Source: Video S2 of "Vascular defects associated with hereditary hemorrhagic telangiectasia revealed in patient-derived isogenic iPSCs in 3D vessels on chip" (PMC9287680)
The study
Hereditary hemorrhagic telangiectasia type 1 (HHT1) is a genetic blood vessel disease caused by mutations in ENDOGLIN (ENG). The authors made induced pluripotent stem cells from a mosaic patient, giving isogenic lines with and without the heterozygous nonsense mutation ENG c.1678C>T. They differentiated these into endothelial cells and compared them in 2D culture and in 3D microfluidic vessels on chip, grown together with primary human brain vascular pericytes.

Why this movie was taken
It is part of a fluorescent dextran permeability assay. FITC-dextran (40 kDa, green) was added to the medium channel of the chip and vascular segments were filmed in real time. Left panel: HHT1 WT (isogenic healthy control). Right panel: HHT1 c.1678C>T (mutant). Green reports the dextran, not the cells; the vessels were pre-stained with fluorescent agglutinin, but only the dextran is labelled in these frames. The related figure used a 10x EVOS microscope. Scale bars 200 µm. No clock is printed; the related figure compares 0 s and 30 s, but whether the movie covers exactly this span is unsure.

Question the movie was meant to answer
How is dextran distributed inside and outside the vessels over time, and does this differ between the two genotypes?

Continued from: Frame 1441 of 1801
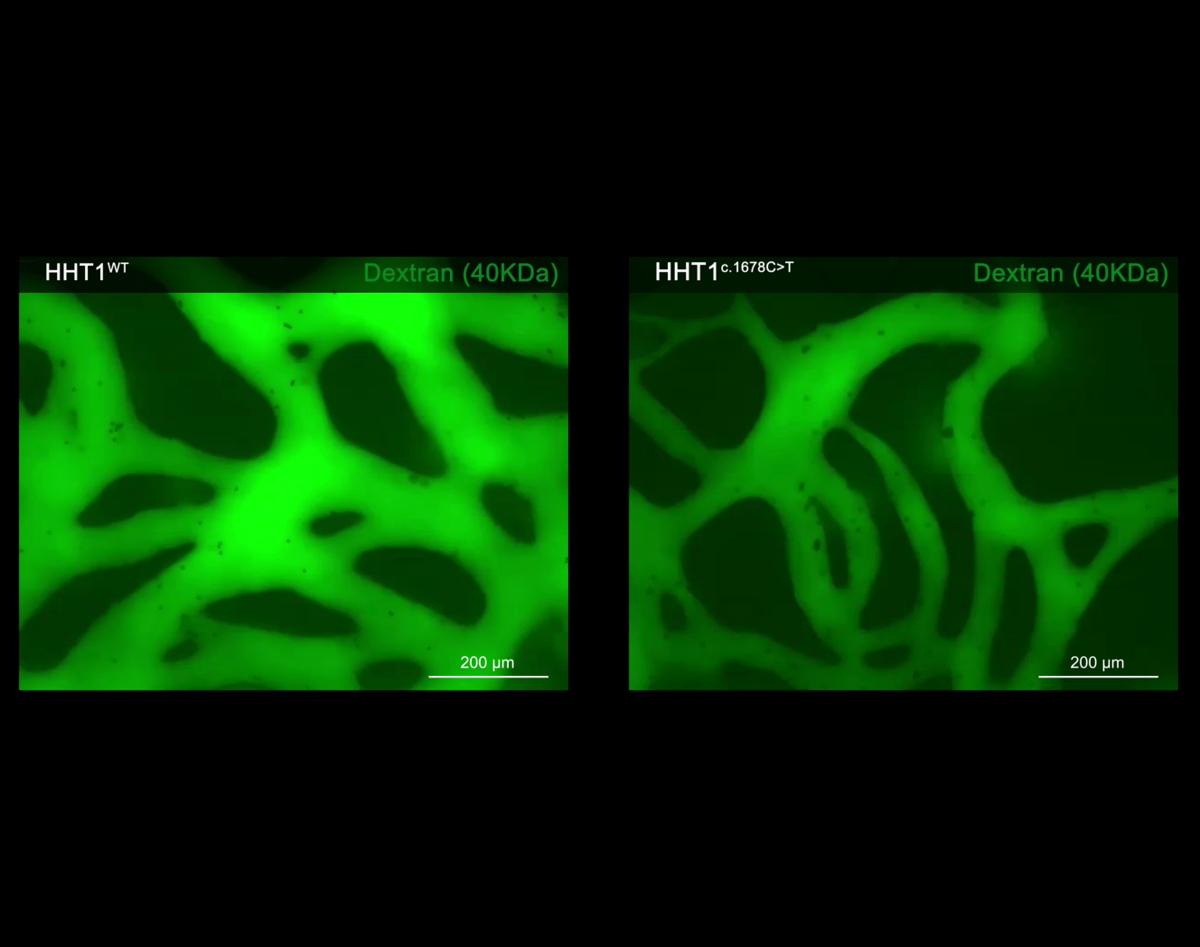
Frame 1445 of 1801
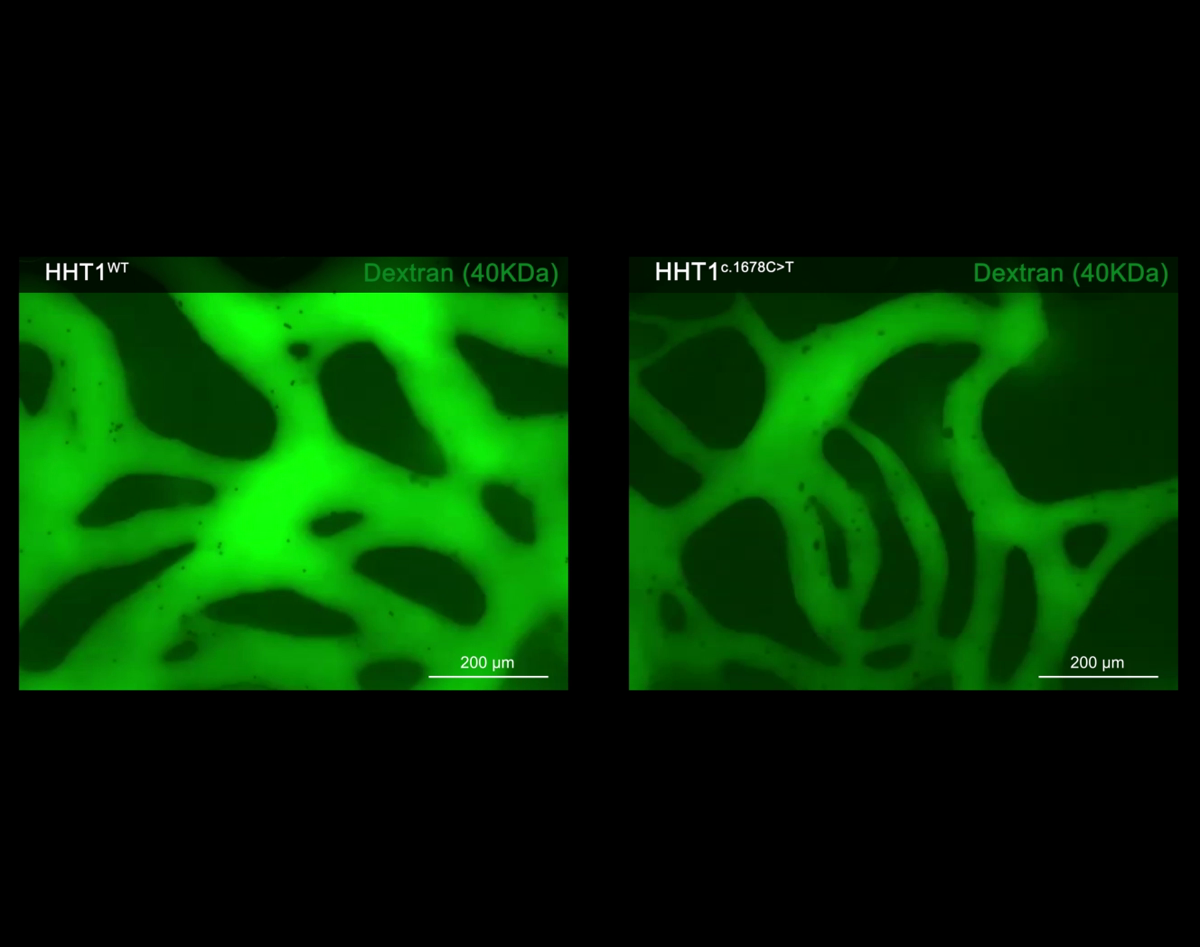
Neither endothelial network visibly changes over these four frames, under a tenth of a second if the movie spans 30 s. Dextran stays in the same lumens and the dark bodies in the mutant hold their places, but the interval is too short to test either barrier.

The mutant's haze is informative here for its shape. Along the nearby branch it flanks only one wall, over a stretch of very roughly 100 µm, while the opposite wall of the same vessel meets dark matrix with a distinct edge. A junctional weakness shared by all the mutant endothelial cells should leak tracer on both sides and along other branches. The one-sided patch instead suggests a local source: either a focal defect involving a few cells, or an unfocused sprout or vessel passing above or below. Its earlier growth beside a lumen that was level or dimming favours the focal defect, but linking it to reduced endoglin would be a guess.

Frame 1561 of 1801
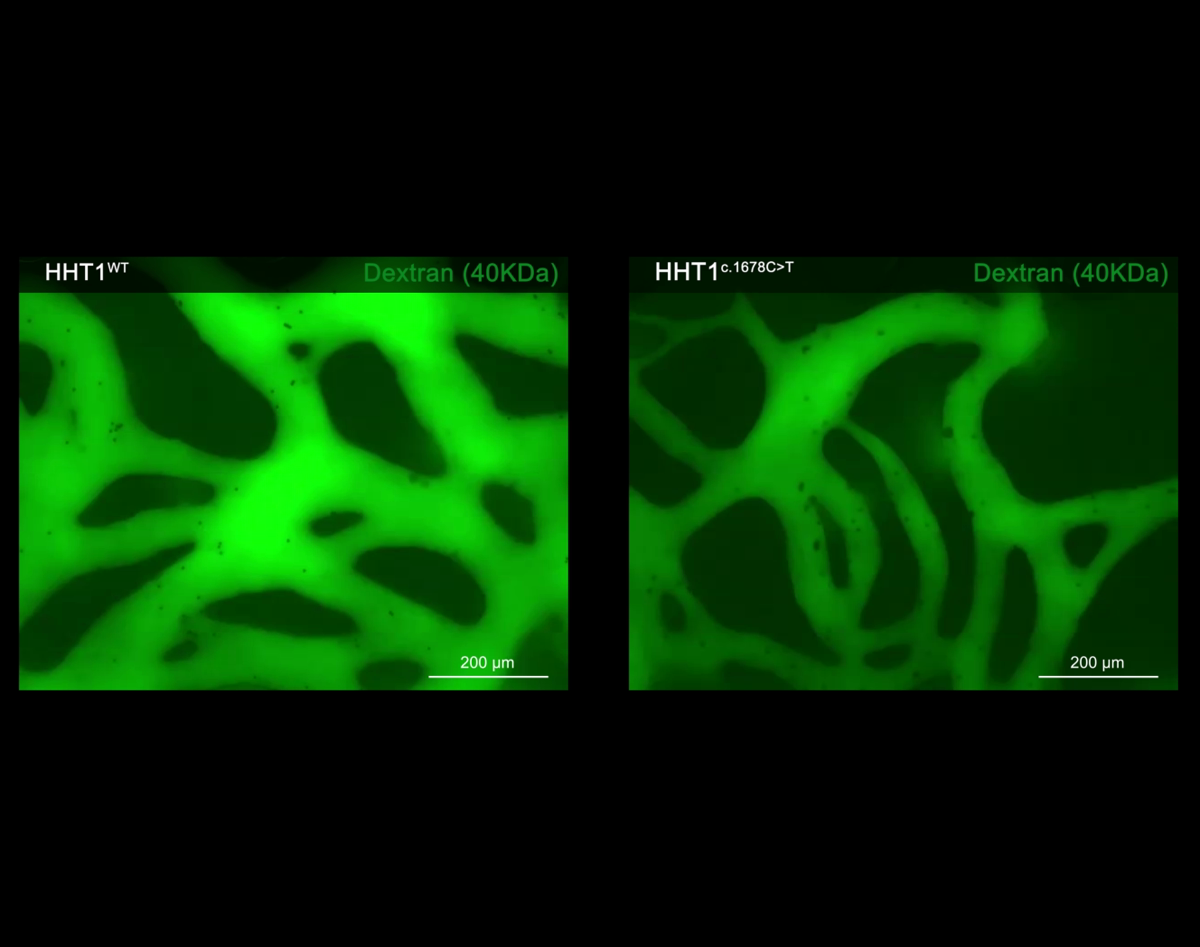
The mutant's branch haze still gains about 1% as the lumen beside it dims by about 1%, and the central junction of the network dims by about 2%. Scattered lumen light would have fallen, so dextran already in the gel, with a little more arriving, fits better. The bend haze stays level. The control lumens change by less than 1%, and the lighter end of its small island gains about 1%. If the movie spans 30 s, about 26 s have passed.

The walls have actually been challenged for longer than that. Dextran was already present in both networks at the first frame, although the control lumens were still filling, so the matrix pattern reflects everything that has leaked since the tracer arrived, an unknown but additional time.

Pericytes complicate the reading of the mutant. In a closely related chip, networks grown without mural cells leaked more dextran [PMC8452600], and the brain pericytes here are primary cells not derived from the patient. They could mask a weakness in the mutant endothelium, but this is a guess that would need vessels grown without them.

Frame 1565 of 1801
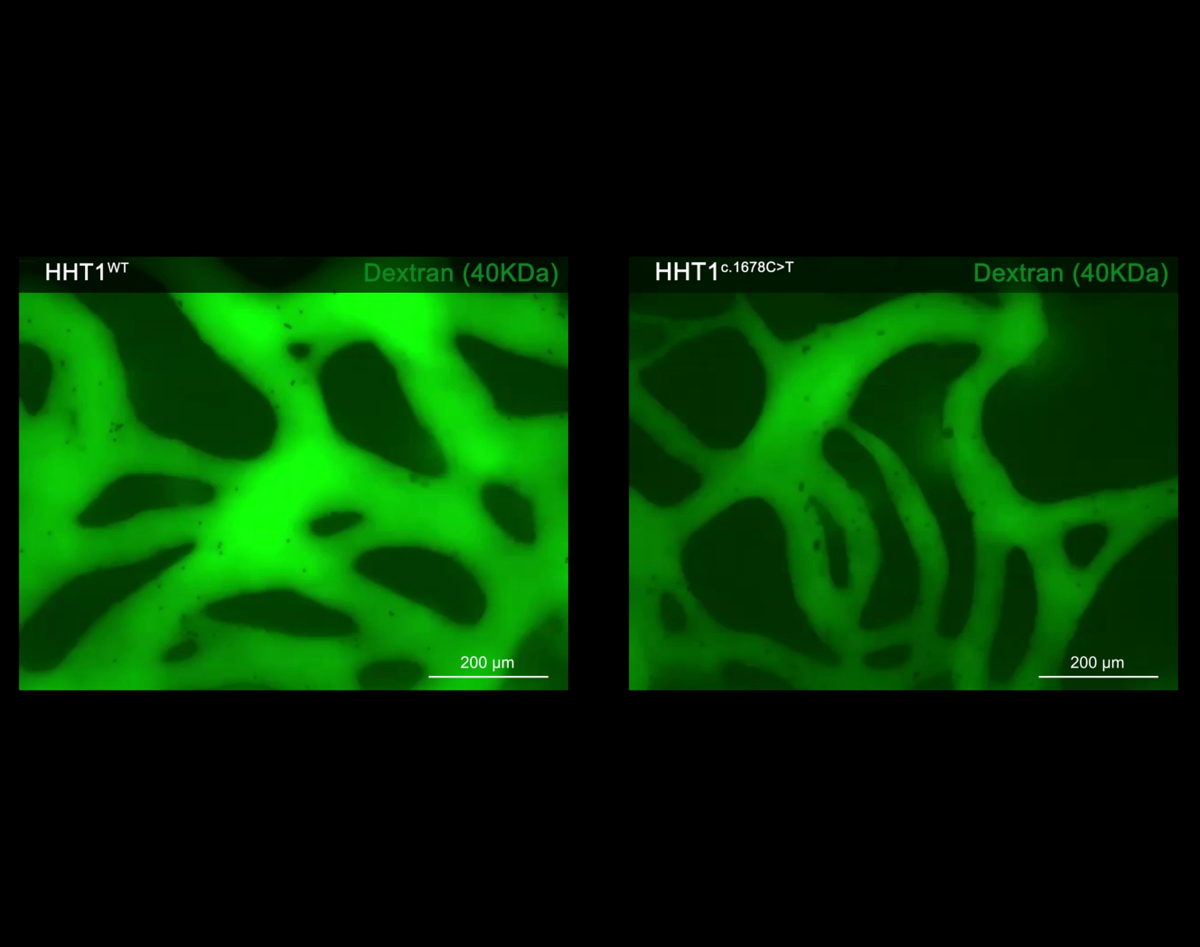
Neither endothelial network visibly changes over these four frames, under a tenth of a second if the movie spans 30 s. Dextran stays in the same lumens, and the dark bodies and the mutant's haze hold their places, but the interval is too short to test either barrier.

The mutant's slender curved branch shows how uneven its lumens are. It narrows to roughly 30 µm where it leaves the wide vessel, then broadens to about twice that. Tracer is continuous through this neck, so the endothelium there probably encloses an open channel; its dimmer signal fits a shallower lumen, not a loss of dextran. Because resistance rises steeply as a tube narrows, such necks probably steer much of the flow into wider branches. Whether this geometry reflects reduced endoglin or ordinary variation in self-assembly cannot be judged from one field.

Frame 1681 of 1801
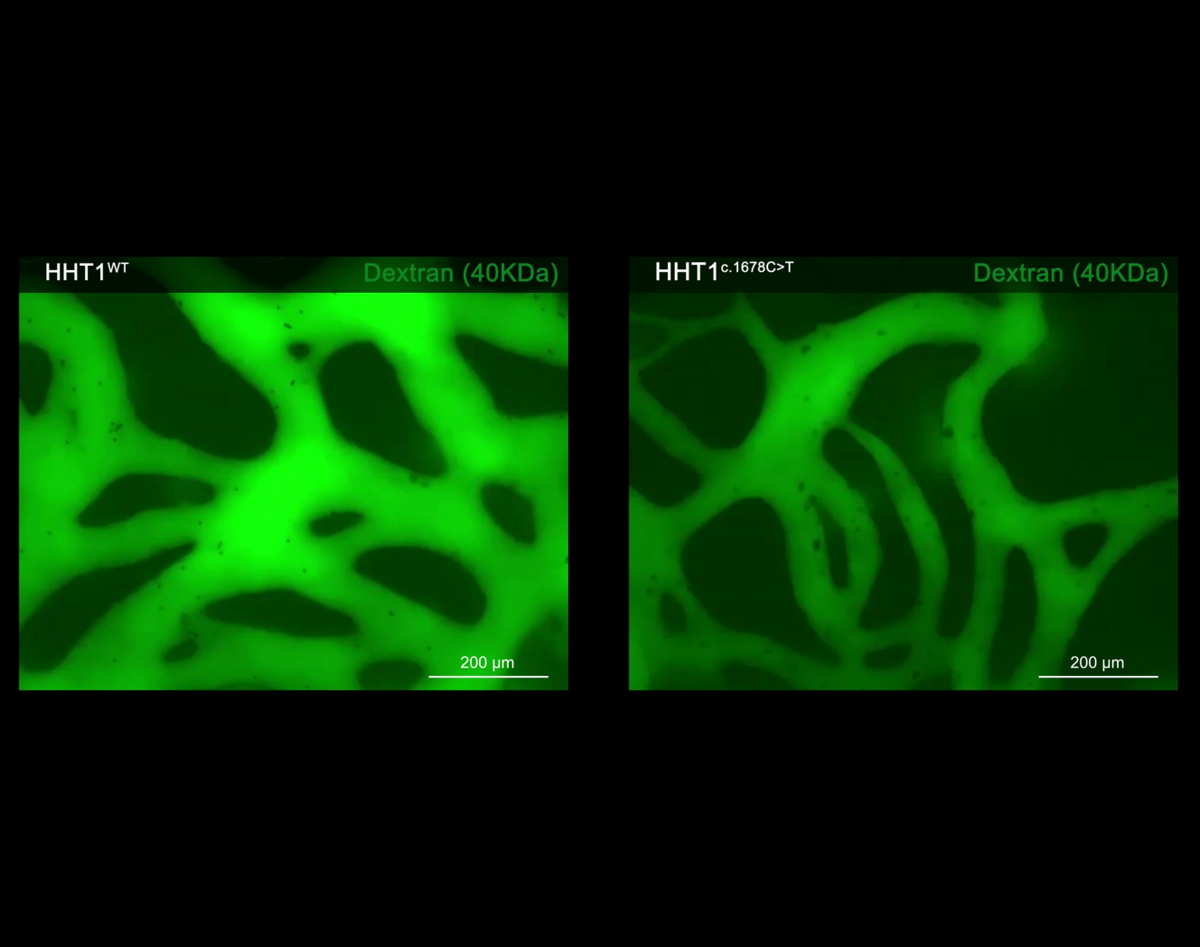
The mutant's main lumens dim by a further 2–3%, yet the haze beside the branch does not fade with them; it gains slightly at the wall and at its outer edge. The bend haze stays level, and the control changes by less than 1% in its lumens. If the movie spans 30 s, about 28 s have passed.

The haze implies an unusually weak spot if it is a leak. Next to the wall it now reaches nearly half of lumen brightness above the dark enclosed matrix, up from about a quarter at the start, and it fades over some 70 µm. Building that against diffusion would require a local permeability of perhaps several times 10⁻⁵ cm/s, more than tenfold above the range given earlier. That points to open gaps between a few endothelial cells, not modest junctional loosening. Light from an unfocused vessel may contribute to the part of the haze present from the outset, but does not readily explain its growth. Whether reduced endoglin opened such gaps cannot be judged from one patch.

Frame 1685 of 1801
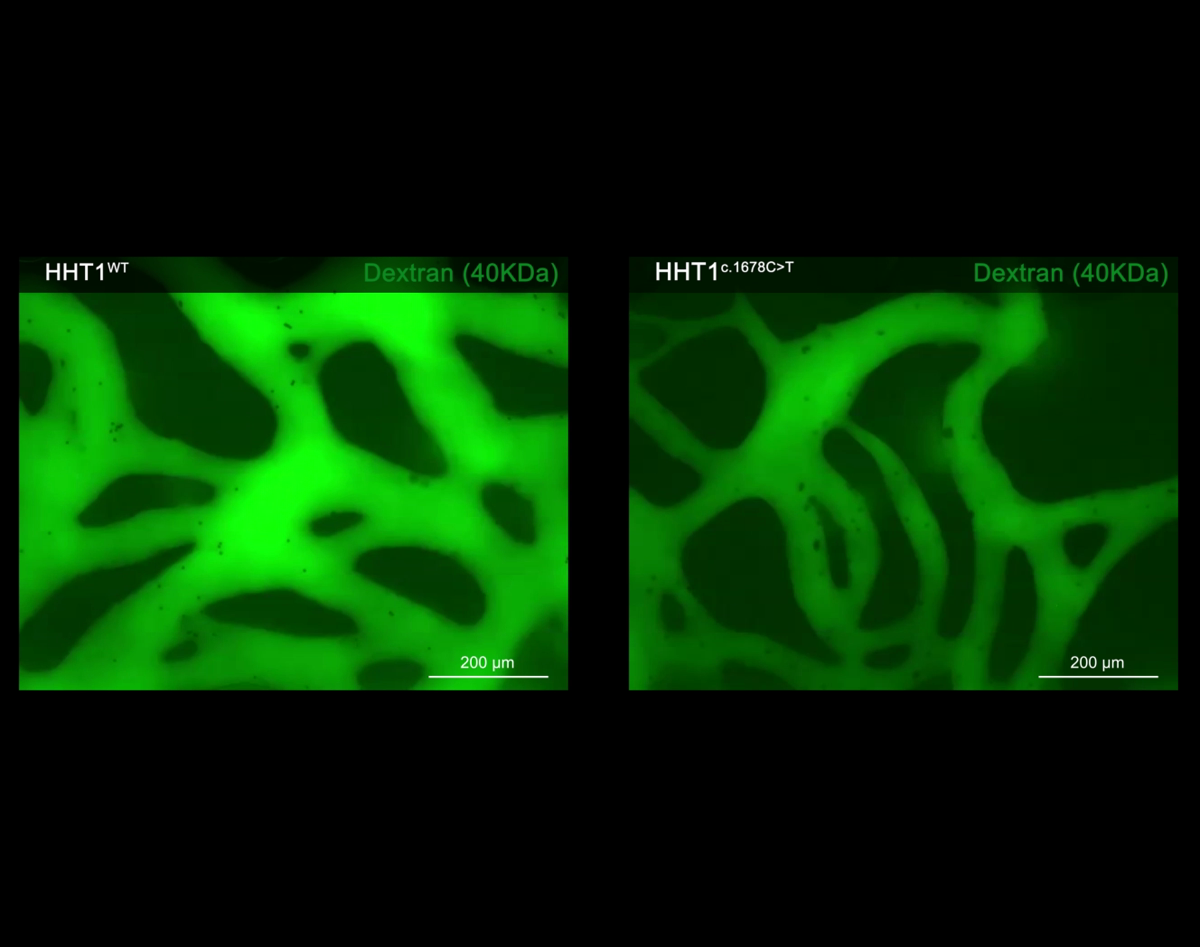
Neither endothelial network visibly changes over these four frames, under a tenth of a second if the movie spans 30 s. Dextran stays in the same lumens and the mutant's haze keeps its extent, so this interval does not test either barrier.

Some dark bodies in the mutant sit right at the lumen margin. The larger one beside the haze, and a smaller one further along the same wall, each notch the dextran outline and hold their places. Such notches fit cells that occupy lumen space while anchored to the wall, perhaps rounded endothelial cells. Normal endothelial nuclei also bulge inward, but every cell has one, so they should be far more numerous and evenly spaced than these scattered bodies. If an endothelial cell were detaching there, its neighbours would have to close the gap to keep the seal, but no detachment is seen, so its link to the haze remains a guess.

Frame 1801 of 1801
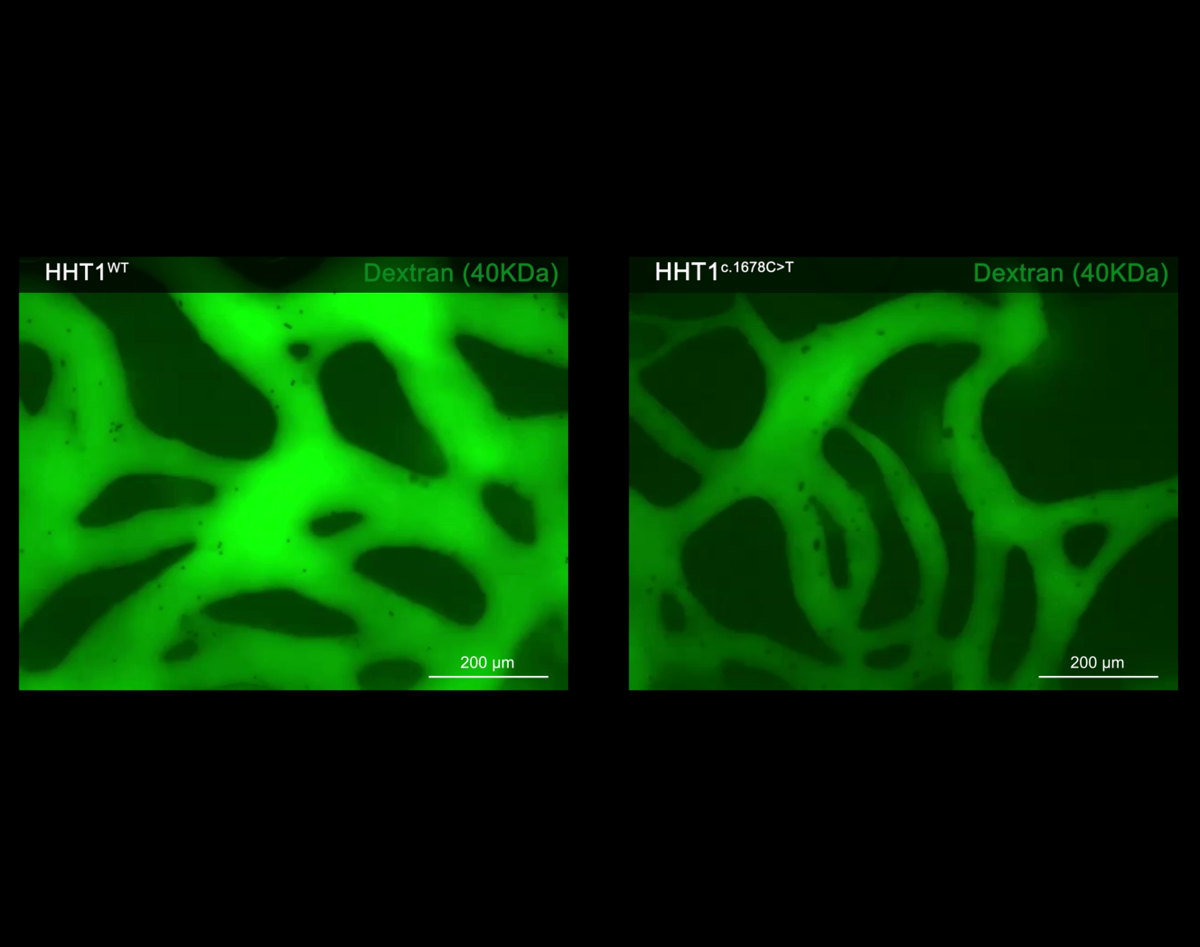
Flow in the mutant shows once more: a faint speck climbs one of its right-hand branches, crosses the central junction and heads toward the branch that carries the haze, covering about 200 µm, or 100 µm/s if the movie spans 30 s. The lumens there dim by about another 1%, the branch haze gains a trace and the bend haze is level. The control changes by about 1% or less.

Over the whole movie no large breach opened, but tracer did not stay put. The control lumens filled, by about half in the left-hand trunk, and its matrix lightened mostly in step with them; one small-island end lagged and could be leaking slowly. In the mutant, the branch haze rose from about a quarter to nearly half of lumen signal and spread some 30 µm, and the bend haze spread about 20 µm before levelling off, although lumens were steady or dimming. Each is brightest at the wall and fades outward without continuing as a tube, which favours dextran leaking at focal sites.

Reduced endoglin could create such weak spots by loosening endothelial junctions or impairing pericyte support, but this is a guess. Pericytes are unlabelled, and one field per genotype cannot establish a mutation effect; replicate chips and wall-normalised intensities are needed.

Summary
Endothelial cells, grown with brain pericytes, formed perfused tubes whose walls hold most 40 kDa dextran while the medium channel resupplies it. Times assume the movie spans 30 s, which is unconfirmed. At 0 s dextran was present throughout both networks and most matrix was dark, with faint halos beside the mutant's bend and one nearby branch. The control lumens were still filling: signal in the left-hand trunk rose by about half, mostly within the first 12 s. The mutant's main lumens stayed level, then dimmed by roughly 5–12% in the last 10 s, for reasons the movie does not show.

Both networks carried flow. At about 8–13 s a speck moved along a control trunk at about 100 µm/s, sped up to 400–550 µm/s in a narrow side branch, rounded a matrix island and left by the neighbouring trunk; a second reached the same junction by another branch. Specks also drifted through the mutant at about 13–17 s and 28–30 s, at about 100 µm/s. Vessel calibre and branching stayed constant.

Both mutant halos grew gradually. The branch halo rose from about a quarter to nearly half of lumen signal (above dark enclosed matrix) and spread some 30 µm, still creeping at the end; the bend halo spread about 20 µm and levelled off after about 16–18 s. They grew although the lumens beside them did not brighten, and matrix across the wall from the branch halo stayed dark, so leakage explains them better than scattered light or defocus. Control matrix also lightened, most at the ends of two islands. One followed its neighbouring lumens, as scattered light would; the other lagged and could be a slow leak or a deeper lumen filling late.

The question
Partly answered. In both genotypes most dextran stays in the lumens. In the mutant it also builds up outside the wall at two sites, while its small enclosed loops stay dark, so the barrier is locally weaker rather than leaky everywhere. The control shows lightening that mostly tracks its filling lumens, with one island end uncertain, so it cannot be called leak-free. The genotypes are compared in one field each, with different vessel geometry, lumen filling and partly saturated control signal. Attributing the difference to the ENG mutation requires replicate chips and matrix intensities normalised to lumen signal and wall area.

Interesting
1. The mutant's leakage is focal, and along the nearby branch it is one-sided. The halo's growth would need a local permeability of perhaps several times 10⁻⁵ cm/s, against about 0.4–1.9 × 10⁻⁶ cm/s for 20–70 kDa dextrans in another microvessel chip [PMC5556097]. A few endothelial cells may have open junctions or lack pericyte cover, echoing the focal lesions of HHT. Confidence is fairly high for focal leakage and low for the cause. Test: stain VE-cadherin and pericytes at mapped leak sites after confocal dextran imaging.

2. Mutant vessels are mostly narrower (median width about 55 µm against 85 µm in the control), with larger avascular gaps. Reduced endoglin might alter lumen expansion or fusion, or pericyte recruitment, but self-assembly varies and only one field each is shown; confidence is low. Test: measure diameter and branching blind across many chips, and rescue ENG expression.

3. Dark bodies stay fixed over or at lumen margins in both networks although medium flows past them, one of them beside the mutant's branch halo. They may be rounded or dying cells attached to the wall, and that one could mark damaged endothelium. Confidence is high that they are immobile and low for their identity or any link to leakage. Test: nuclear, viability and endothelial stains with confocal sections, then ask whether leaks occur near them more often than chance.

